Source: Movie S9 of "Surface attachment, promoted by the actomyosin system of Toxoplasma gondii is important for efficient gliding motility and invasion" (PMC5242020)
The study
The authors compare mutants of the actin-myosin system of the parasite Toxoplasma gondii (act1, mlc1 and myoA) to test what this system does in gliding and host cell invasion. MLC1 is a myosin light chain thought to anchor the motors MyoA and MyoC at the parasite periphery.

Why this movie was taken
It is one of the live recordings of parasites added to a layer of human foreskin fibroblasts (HFF) to follow invasion. The parasites are an mlc1 conditional knockout, in which rapamycin triggers removal of the gene. They were released mechanically from their previous host cells and filmed after settling for about 5 min. Single panel, transmitted light (DIC), greyscale, 40× objective, no fluorescent marker shown. One frame per second; the printed clock (minutes:seconds) runs from 00:00 to 00:24. A white scale bar is drawn without a value; the matching figure gives 10 µm, but this is not stated for the movie. Several parasites are in view and the first and last frames carry no label showing which one to follow.

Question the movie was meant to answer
How does a parasite without mlc1 behave at a host cell, and over what time?

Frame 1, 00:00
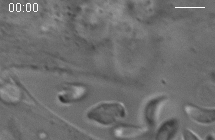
Toxoplasma tachyzoites are resting on a fibroblast layer that they must enter to replicate. From other work, a tachyzoite secretes adhesins from its apical end, grips the host, and drives itself forward with myosin motors lying between its plasma membrane and inner membrane complex. In that model MLC1 tethers MyoA and MyoC there, so that they pull on actin coupled to the adhesins. The parasite then squeezes through a ring-like junction with the host membrane into a new vacuole, normally within tens of seconds. Deleting mlc1 should uncouple the motors from the periphery, so the test is whether a parasite can still attach and enter, and whether it stalls or deforms on the way.

At this moment several parasites lie on or beside the spread fibroblasts, whose thin margins and fibre-like edges cross the field. One is a typical crescent; a neighbour is broad, pointed at one end and notched at the other, and could be a deformed parasite, a dividing one or two overlapping. A third, rounder body contrasts strongly at both ends, probably because it is tilted or at another focal height. No parasite shows a clear entry constriction, and a single frame cannot separate attachment from early invasion, or reveal gene loss in any one cell.

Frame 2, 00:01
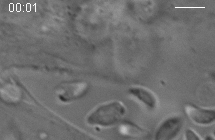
The crescent-shaped tachyzoite is not firmly fixed to its substrate. Within one second it swings round by roughly a quarter turn and its centre shifts about 6 µm (if the bar is 10 µm), nearly two body widths, toward the fibroblast margin, and its concave side now faces a different way. That step is faster than gliding usually is: in Matrigel, wild-type tachyzoites average about 0.6 µm/s and peak near 2 µm/s (PMC3906025). It therefore fits a loosely attached cell that flips, is released at one end or is pushed by the medium better than it fits steady helical gliding, although one step cannot exclude a brief active contribution. One end now lies close to the host edge, but the body shows no constriction and the edge shows no response, so contact is possible and entry is not shown.

The broad neighbour stays in place while its notch largely fills in. That makes a fixed deformity less likely and favours tilting, flexing or overlapping bodies. Smaller tilts in other parasites suggest that several are weakly held, although the one farther right barely moves.

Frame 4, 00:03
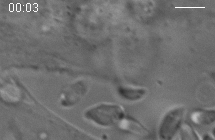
The crescent-shaped tachyzoite rolls and then makes a second jump toward the host. First it rolls about its long axis almost in place, moving less than 1 µm, and its curve flattens. Within the next second the curve reappears facing the opposite way, while the narrow end moves forward about 3 µm and the body's centre 4–5 µm (if the bar is 10 µm). Rolling coupled to end-first travel resembles helical gliding, but this step is faster than the roughly 2 µm/s peak reported for wild-type tachyzoites in Matrigel (PMC3906025). A flip of a loosely held cell, perhaps helped by the medium, therefore explains it at least as well as residual MLC1 or another motor. A nearby speck of debris drifts the same way by only about 0.7 µm, and other parasites shift in different directions, which argues against uniform flow but not against local drift.

The leading end, presumably apical, now meets the fibroblast margin, where attachment could begin. The parasite shows no constriction, so entry has not visibly started. Its neighbours keep tilting, including the one farther right that had seemed steady, so weak attachment is widespread.

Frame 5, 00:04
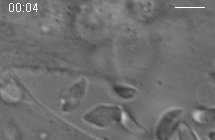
The crescent-shaped tachyzoite keeps travelling with the same end in front, advancing about a fifth of the scale bar (roughly 2 µm if the bar is 10 µm) along the fibroblast margin. This step alone would be near the peak speed of wild-type tachyzoites in Matrigel (PMC3906025), whereas the glider recorded for this mutant in the same study never exceeds about 1 µm/s. The cell could retain some MLC1 or use another source of force, but the uneven steps, slowing after a jump, fit settling against the host at least as well as sustained gliding.

Its concave side flattens and the outline becomes shorter and more teardrop-shaped, which probably reflects continued rolling. The leading tip tapers into a faint extension that reaches the host edge, but no ring-like constriction divides the body, so this is contact at most, not demonstrable entry.

The other parasites still tilt in different directions: the rounder one near the margin now shows a longer, pointed profile. Beside the broad parasite, a separate, elongated cell with one bright end now abuts its notched end, which supports neighbouring or overlapping bodies as part of that odd shape.

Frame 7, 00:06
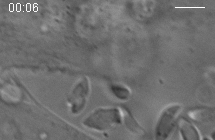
The tachyzoite at the fibroblast margin has slowed at its front, and its rear is catching up. In the first second the whole cell creeps forward by well under a micrometre (if the bar is 10 µm). In the next, the tip hardly moves while the rear advances roughly 1.5 µm, leaving a shorter, rounder profile. A faint, tapering extension still links the tip to the host edge and slides along it with the cell. This would fit an apical end that has gripped the host and is either beginning to slip beneath the margin or anchoring a body that tips upward. Tilting shortens a cell in projection without any entry, and no waist or growing inner part is visible, so early invasion is only a possibility. The slowing also weakens the case for sustained gliding.

The parasite beside it briefly loses its outline, then reappears more upright, its rear swung sideways while its narrow end again points to the host edge. It probably rolled or lifted, perhaps held loosely by that tip. The broad parasite still abuts its elongated neighbour.

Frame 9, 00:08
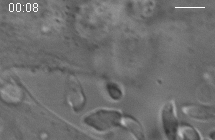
The tachyzoite at the fibroblast margin is not yet firmly anchored there. Its tip slides along the host edge by about 1.5 µm (if the bar is 10 µm) while its rear swings further, turning the shortened body more steeply toward the edge. The motion is modest in the first second and larger in the next. A faint dense patch now stands out on the host edge just ahead of the tip. This fits apical contact with the body pivoting or tipping around it; the patch could be the apex slipping under the margin or host membrane gathered there, so entry remains unproven. Several other parasites, and slightly a speck of debris, shift in the same direction, so medium movement may contribute.

The next parasite along rolls and reverses its apparent curve: its narrow end sweeps several micrometres along the margin while its rear hardly moves. That corrects my suggestion that the tip held it; a rear attachment fits better.

The broad parasite's notched end narrows to a point that still meets its elongated, now curved neighbour. Their persistent contact suggests adhesion, or perhaps incompletely separated daughters.

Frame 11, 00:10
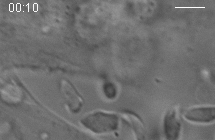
The tachyzoite at the fibroblast margin now appears tethered by its front end, and the dense patch at the host edge is growing. Its body swings about 1.5 µm sideways (if the bar is 10 µm), more in the first second than the second, and ends rounder and slightly shorter in projection. The patch joined to its tip barely shifts sideways but becomes denser and larger in each second. The sideways push may be passive, since debris and the broad parasite shift the same way, so the fixed patch points to an apical grip. It could be the apex advancing inside the host behind an early constriction, or host membrane gathering at the attachment site; its growth makes early entry more likely. Tipping could explain the shortening outside, so entry is still unproven.

The neighbouring parasite's narrow end swings about 3 µm, leaving the margin, while its rear stays put, which supports rear attachment. The broad parasite's pointed end becomes blunt, again suggesting rolling. Near the field edge, a curved parasite moves out of view, consistent with weak attachment.

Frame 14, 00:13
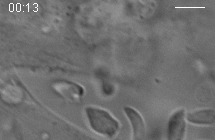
The tachyzoite at the fibroblast margin is now very probably entering the host cell. Its front creeps inward by about 0.3–0.7 µm in each second (if the bar is 10 µm), and the dense patch on the host side grows until it is about as wide as the body outside, which shrinks by roughly a micrometre. A waist about 2–3 µm wide joins them at the host edge, as expected where a parasite squeezes through the junction. The inner part lacks the outer body's bright halo, which fits a host covering. This matched gain and loss favours entry over gathered host membrane or tipping alone. If MLC1 is gone, residual motor activity, another force or host membrane movement could drive it; the frames cannot say which.

The neighbouring parasite's rear swings several micrometres toward the margin as the cell rotates, so my rear-attachment reading no longer holds. The broad parasite separates from its curved neighbour in the last second, making incompletely separated daughters unlikely.

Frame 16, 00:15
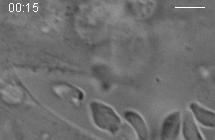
The tachyzoite at the fibroblast margin is now most of the way into the host cell, which strengthens the case for invasion. The part still outside shrinks from about 4 to 2.5 µm wide (if the bar is 10 µm), and its rear is drawn in by roughly 1.5 µm, faster in the second second than the first. The inner part meanwhile broadens into a faint lobe. The waist between them stays near the host edge, as expected if the parasite slides through a junction anchored in the host and regains its width beyond it.

Only about 7 s have passed since the inner part first appeared, so this entry shows no stall. Some force is therefore carrying the cell inward, but whether it comes from leftover MLC1, other motors or the host remains open.

The free parasites keep shifting. The broad one touches its curved neighbour again, so their contact may just reflect drift, and two adjacent elongated bodies now diverge near the field edge.

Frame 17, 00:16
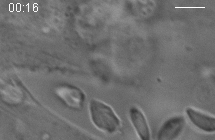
The tachyzoite at the fibroblast margin has brought its rear to the host edge, so entry looks nearly complete. In one second its rear moves inward by roughly 2.5 µm (if the bar is 10 µm), the fastest step of this entry so far. The small outer part and the waist disappear, leaving one low-contrast oval whose denser rear end still lies at the edge. The front also advances by more than a micrometre, faster than before, so the whole cell moves rather than just losing its outer portion from view. Loss of the waist is expected as the rear clears the junction, although these frames cannot show the vacuole sealing, or fully exclude slipping beneath the fibroblast. In other work, wild-type parasites also speed up toward the end of entry, whereas mlc1 knockouts often stall first (PMC6893294).

The entry has taken about 8 s since a distinct inner part appeared, and some 12 s if the faint extension seen from 00:04 was already the apex inside. Either is shorter than the 20–30 s recorded for control parasites (PMC3954763). If this cell lacks MLC1, MLC1 is not essential for rapid entry; leftover protein remains possible.

The free parasites keep rolling and shifting, and the curved one again parts from the broad one, consistent with loose contact.

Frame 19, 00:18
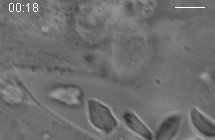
The parasite that entered draws its rear clear of the host edge and starts to turn beneath it, with nothing left outside. The single oval resolves into two faint patches 5–6 µm apart (if the bar is 10 µm), probably its two ends. In the first second the rear moves inward by about 2.7 µm, at least as fast as any step before it, and the inner end by about 1.9 µm; in the next they move only about 1.4 and 0.5 µm. Because the rear travels more, the body's long axis swings by roughly 25–30° toward the line of the margin. Forward movement therefore continues briefly after the rear passes the edge and then gives way to turning, driven by the parasite or by the host around it. The body between the patches fades almost into the host background, from host covering or a change in tilt or focus. Host membrane left at the entry site would have stayed there, so the moving outer patch is better read as the rear. Vacuole closure cannot be seen.

The parasites outside stay free: the rounder one nearest the margin rolls and lengthens in profile, and the slender one swings its near end by about 2–3 µm. Failure to enter is therefore not the rule or the exception here; outcomes differ between cells, and gene loss in each remains unknown.

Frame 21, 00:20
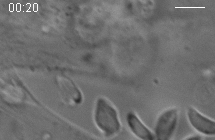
The parasite that entered slows almost to a halt, as expected once propulsion through the entry site has ended. Both ends shift by about 0.6–0.7 µm in the first second (if the bar is 10 µm) and by less than 0.1 µm in the next. The body swings a few degrees further toward the line of the margin. Its rear patch stays visible and moves with the inner one, so the two keep behaving as the ends of a single cell. Nothing re-emerges outside, which fits retention beneath the host edge, although a sealed vacuole still cannot be seen.

The free parasite nearest the margin turns steeply toward it. Its narrow end sweeps about 5 µm in the first second and 2 µm in the next, while its notched rear moves much less, so it pivots more than it glides. That end, perhaps apical, now lies beside the host edge, but no waist or inner part shows entry. Its body loses contrast while still outside, probably by changing tilt or height, so fading alone was weaker evidence of host covering than I implied. The broad parasite and those farther along shift in opposing directions, consistent with loose attachment and arguing against one uniform flow.

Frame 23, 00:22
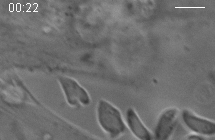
The parasite that entered now makes only slow residual movement: both ends creep about 0.3 µm in each second (if the bar is 10 µm), the axis turns a few degrees more, and nothing reappears outside. That fits retention without further propulsion. The body now lies as a faint, curved crescent almost parallel to the margin it crossed.

The free parasite nearest the margin remains outside and turns to show a pointed end toward the host and two blunt lobes separated by a cleft. Its outline recovers mostly in the first second, so its earlier fading came from tilt or height, not host covering. The pointed end moves roughly 1 µm while one lobe swings 2–3 µm, with no waist or inner part, so it may be weakly held there but is not entering. The cleft probably marks two joined daughters or an overlapping pair. Toxoplasma daughters usually stay joined by their basal ends, so my "apical" label for the pointed end is uncertain. Loss of MLC1 need not explain this shape.

The other free parasites still shift in differing directions, so weak attachment persists.

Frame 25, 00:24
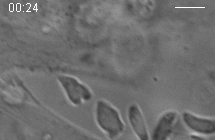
The parasite that entered stays beneath the host margin. Both of its ends shift by less than about 0.2 µm (if the bar is 10 µm) and nothing is back outside, so 7–8 s after its rear crossed the edge it shows neither expulsion nor further travel. This supports retention, though a sealed vacuole is still not visible.

The cleft parasite at the margin rocks while its pointed end stays near the host edge. That tip moves about 0.7 µm and comes back, while the lobes swing about 1.7 µm in the first second and partly return in the next, so it may be loosely held by the tip. The lobes move together and keep their cleft, favouring joined daughters over chance overlap. No waist forms, so it remains outside. The slender parasite turns more upright and parts from the broad one, again consistent with loose attachment.

Over 24 s, one parasite probably entered in about 8–9 s with a transient waist and no stall, then turned to lie along the margin, while others did not enter. If it lacked MLC1, rapid entry does not strictly require it, but neither gene loss nor leftover protein can be judged here.

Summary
Toxoplasma tachyzoites must enter a host cell to replicate. In the standard model, MLC1 anchors myosins at the parasite periphery, where they pull on actin coupled to adhesins and drive the cell through a junction with the host membrane.

From 00:00 to 00:04, a crescent-shaped parasite rolls and reaches a fibroblast margin in uneven jumps of up to about 6 µm in one second (if the bar is 10 µm), too fast for steady gliding and probably partly passive. From 00:06 to 00:10 it slows, and its body swings around a front that becomes fixed at the host edge, where a faint inner patch is distinct by 00:08 and then grows. By 00:13 a waist joins an inner and an outer part. The outer part shrinks as the inner one grows, and the rear crosses the edge at 00:16–00:17. The parasite moves deeper, turns by about 40° in all to lie along the margin, nearly stops by 00:20 and remains inside at 00:24. The other parasites in view roll, pivot and touch without visible entry, consistent with weak attachment.

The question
The movie answers this partly. One parasite in the mlc1 knockout population very probably enters a fibroblast in about 8–9 s (00:08 to 00:16–00:17), or at most about 13 s if its apex was already inside at 00:04, through a transient waist and without a long stall. The 00:13 frame shows the waist best; 00:18 and 00:24 show the parasite retained, with nothing left outside. Control parasites took 20–30 s in earlier work (PMC3954763). If this cell lacked MLC1, rapid entry does not strictly require it. Fast entry is not the only outcome: in the companion movie of the same mutant (Movie S10), entry takes roughly 100 s, and stalls of up to 8 min are reported for acto-myosin mutants including mlc1 (PMC6893294). The frames here show neither gene loss nor residual protein, there is no control in view, and vacuole sealing or slipping beneath the fibroblast cannot be resolved. One event gives no invasion frequency; earlier work put mlc1 knockout invasion at about 28% of wild type (PMC3954763).

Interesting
1. Entry speeds up at the end: the front moves inside at about 0.3–0.7 µm/s until 00:15, then the rear advances about 2.5–2.7 µm in each of the next two seconds (if the bar is 10 µm). Wild-type parasites also accelerate late (PMC6893294). Release of a squeezed body or a host push could explain this. Confidence is moderate to high for the speed change and low for the cause. Faster imaging with a junction marker (RON proteins) and labelled host actin would test it.

2. After its rear clears the edge, the parasite turns to lie almost parallel to the margin (00:16–00:22). The slowly entering mlc1 parasite in Movie S10 also turns after entry. Remaining motor activity or the stiff, aligned host cortex could do this. Confidence is moderate to high for the turn and low for the cause. Comparing knockout and control parasites, with host actin labelled or blocked, would test it.

3. The entering parasite travels end-first beforehand (00:01–00:04), but its jumps are faster than the gliders recorded in the same study, which peak near 3 µm/s in the RH strain and 1 µm/s in the mlc1 knockout. Flipping or local drift is therefore a serious alternative to motor-driven travel. Confidence is moderate. Tracking MLC1-negative cells against dead parasites and beads would separate these.

4. One free parasite has two lobes joined at a pointed end (00:18–00:24), and that end moves less than the lobes from 00:22 to 00:24. It may be a pair of unseparated daughters held by their basal end. Confidence is moderate for a pair and low for any link to MLC1. Inner membrane complex and apical markers, counted in knockout and control parasites, would test this.

